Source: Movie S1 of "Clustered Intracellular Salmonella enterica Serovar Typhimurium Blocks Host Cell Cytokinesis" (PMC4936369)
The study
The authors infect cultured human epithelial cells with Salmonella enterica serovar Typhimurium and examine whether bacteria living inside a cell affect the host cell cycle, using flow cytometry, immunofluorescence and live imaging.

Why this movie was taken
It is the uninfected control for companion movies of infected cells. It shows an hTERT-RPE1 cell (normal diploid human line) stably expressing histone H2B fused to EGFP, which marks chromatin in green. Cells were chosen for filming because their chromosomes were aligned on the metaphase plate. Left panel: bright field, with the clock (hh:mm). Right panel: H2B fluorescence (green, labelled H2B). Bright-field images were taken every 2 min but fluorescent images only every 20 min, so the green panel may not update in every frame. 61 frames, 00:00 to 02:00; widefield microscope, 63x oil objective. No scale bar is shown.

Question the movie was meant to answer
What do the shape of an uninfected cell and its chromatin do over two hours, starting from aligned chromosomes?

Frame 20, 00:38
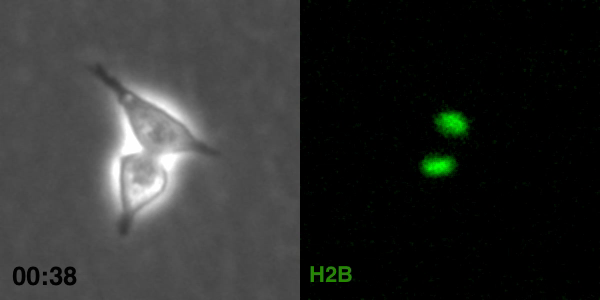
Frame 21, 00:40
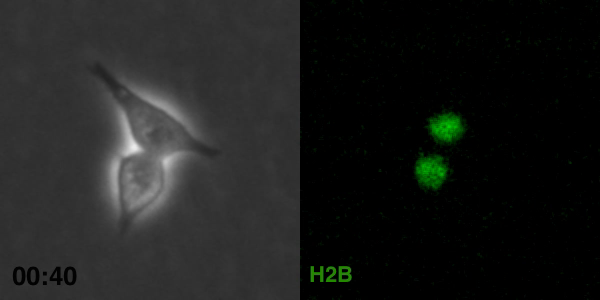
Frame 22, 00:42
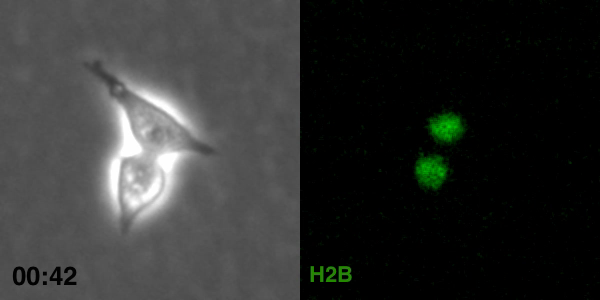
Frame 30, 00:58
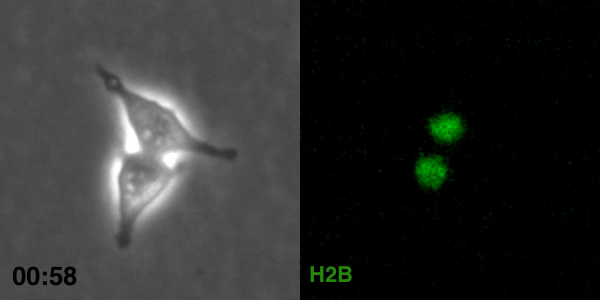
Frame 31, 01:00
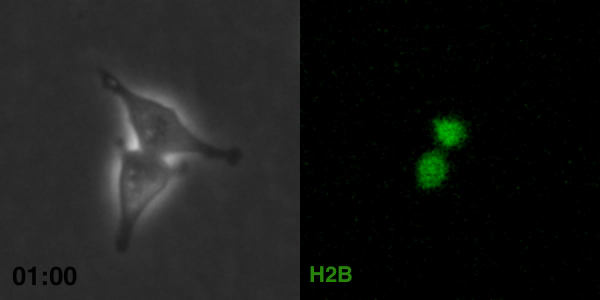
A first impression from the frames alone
A regrown process follows the path of the withdrawn one and stops at about the same endpoint. Seen: the upper daughter's outer process withdrew to a blunt end by 01:14. A fine strand appeared at 01:20 and grew out along the same line. By 01:28-01:38 its tip lay, by eye, almost where the first tip had been at 00:38-00:42, and it then nearly stopped lengthening. The notes recorded the shared path but not the shared endpoint. Established: rounding or retracting cells can leave retraction fibres, adhesions or deposited matrix that guide later spreading. Inference: the cell may have left a substrate-bound memory of its earlier footprint, used for only one withdrawal-and-return cycle here.

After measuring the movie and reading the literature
Cell arm withdraws, then regrows to similar spot
In one uninfected daughter cell, a thin arm was pulled in and about ten minutes later another grew along nearly the same line to about the same farthest point, but the cell's own shape predicts that direction about as well as a mark left on the surface would.

What cannot be tested comes first. This bright-field movie has no marker for adhesions or membrane left on the dish, and there is only one uninfected cell, so the cause of the event is open.

The event itself is real. After division the upper daughter sent out a thin arm, withdrew it between 01:04 and 01:14, and from 01:20 grew another. The farthest tips of the two arms lie about 2 pixels apart after some 60 pixels of growth, and the lines have similar angles. The second starts on the old line, then slides sideways as the body moves. The endpoint is less exact than it looks: the first arm reached that far only briefly and usually sat about 10 pixels shorter. Image drift is too small to create this.

Was the second arm following a mark? Several measurements speak against needing one. The long axis of the cell's rear, taken just before regrowth, already points within 0-5 pixels of the old far tip at frames 39-40, and within about 10 at frame 41. It turns away in the frames before and after, so geometry is not a full account either, and it does not set the length. No strand is visible between the two arms; a weak dip in a line measurement is uneven and sits near a halo, so I do not count it. When the second arm withdrew, none returned in the remaining 14 minutes.

The other two movies show infected cells. In both a process regrew on roughly its former axis. In one it overlapped the old base, lingered near the old tip and then passed it; in the other it ran alongside the old line and straight past. Stopping near the old endpoint is therefore 1 of 3 processes.

The source paper's Figure 3H shows the arm present, absent and present again at 20-minute steps, without comment. The nearest work I opened reports that daughters respread along retraction fibres into their mother's footprint (PMC7614879); another shows that migrating cells, including RPE1 cells more mildly, respond to their footprints (PMC8257581). What is left as new is one daughter's arm returning once to a similar place.

My judgement: a confirmed single event, with substrate memory and cell geometry about equally likely. It is a modest case of a known kind of behaviour. Filming many uninfected daughters with an adhesion marker, and scoring whether new arms end at old tips more often than the cell axis predicts, would decide it.

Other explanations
(1) Body geometry, about 43%: the process re-emerges from the rear corner along the body axis. FOR, shown: the long axis of the rear body just before and at regrowth is 41-42 deg at f39, 38-46 deg at f40, 34-36 deg at f41, and that axis extended misses the old far tip by only 0-1 px (f39), 0.5-5 px (f40) and 9-11 px (f41) over three thresholds; S2 and S3 regrow on the old axis but miss or pass the endpoint. AGAINST: the axis rotates, missing by 11-13 px at f38 and 14-15 px at f42, while the new process held 43-49 deg; axis does not set length. (My first automatic mask at f38-f40 picked the leading lamella and is discarded, a check.) (2) Intrinsic length limit plus chance, about 10%: n=1 and the first tip wandered about 10 px. (3) Drift or codec artefact, about 3%: shifts 0-2 px against tens of px of movement, seen in raw frames. (4) Tail left by body movement rather than growth, about 2%: the tip moves outward (kymograph).

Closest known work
Nearest, opened by passages: PMC7614879. Retraction fibres act as memory of interphase shape and guide daughters into the mother's footprint (MCF10A). Same: post-mitotic respreading to former sites. Differs: first respreading after mitosis, not a second extension of a daughter's own withdrawn process. Left as new: one such return, n=1. PMC8257581, opened by passages: migrating cells leave long-lived footprints and turn at the edge of visited ground; RPE1 tested, milder effect. Differs: whole cells on patterned lines. PMC10431708, opened by passages: fibroblast tracks from retraction fibres guide cancer cells; differs: another cell reads the track. PMC10165398, opened by passages: tips of mitotic retraction fibres stay in place, tips in detaching interphase cells slide. PMC4167701, not opened (abstract opening only): filopodia adhesions mature with local lamellipodial cycles.

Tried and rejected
Residual fibre in the gap: weak, uneven, not visible; the same contrast measure clearly finds the visible process and the faint S3 strand. Body-axis test: first mask wrong at f38-f40, redone over three thresholds; it went against the memory reading. Shared background texture across movies as a test of optics-fixed pattern: no match, inconclusive because crops differ. Automatic tips in S2 and S3 are noisy near halos, so overlays and crops were used. Searches for re-extension of a withdrawn process gave no direct match.

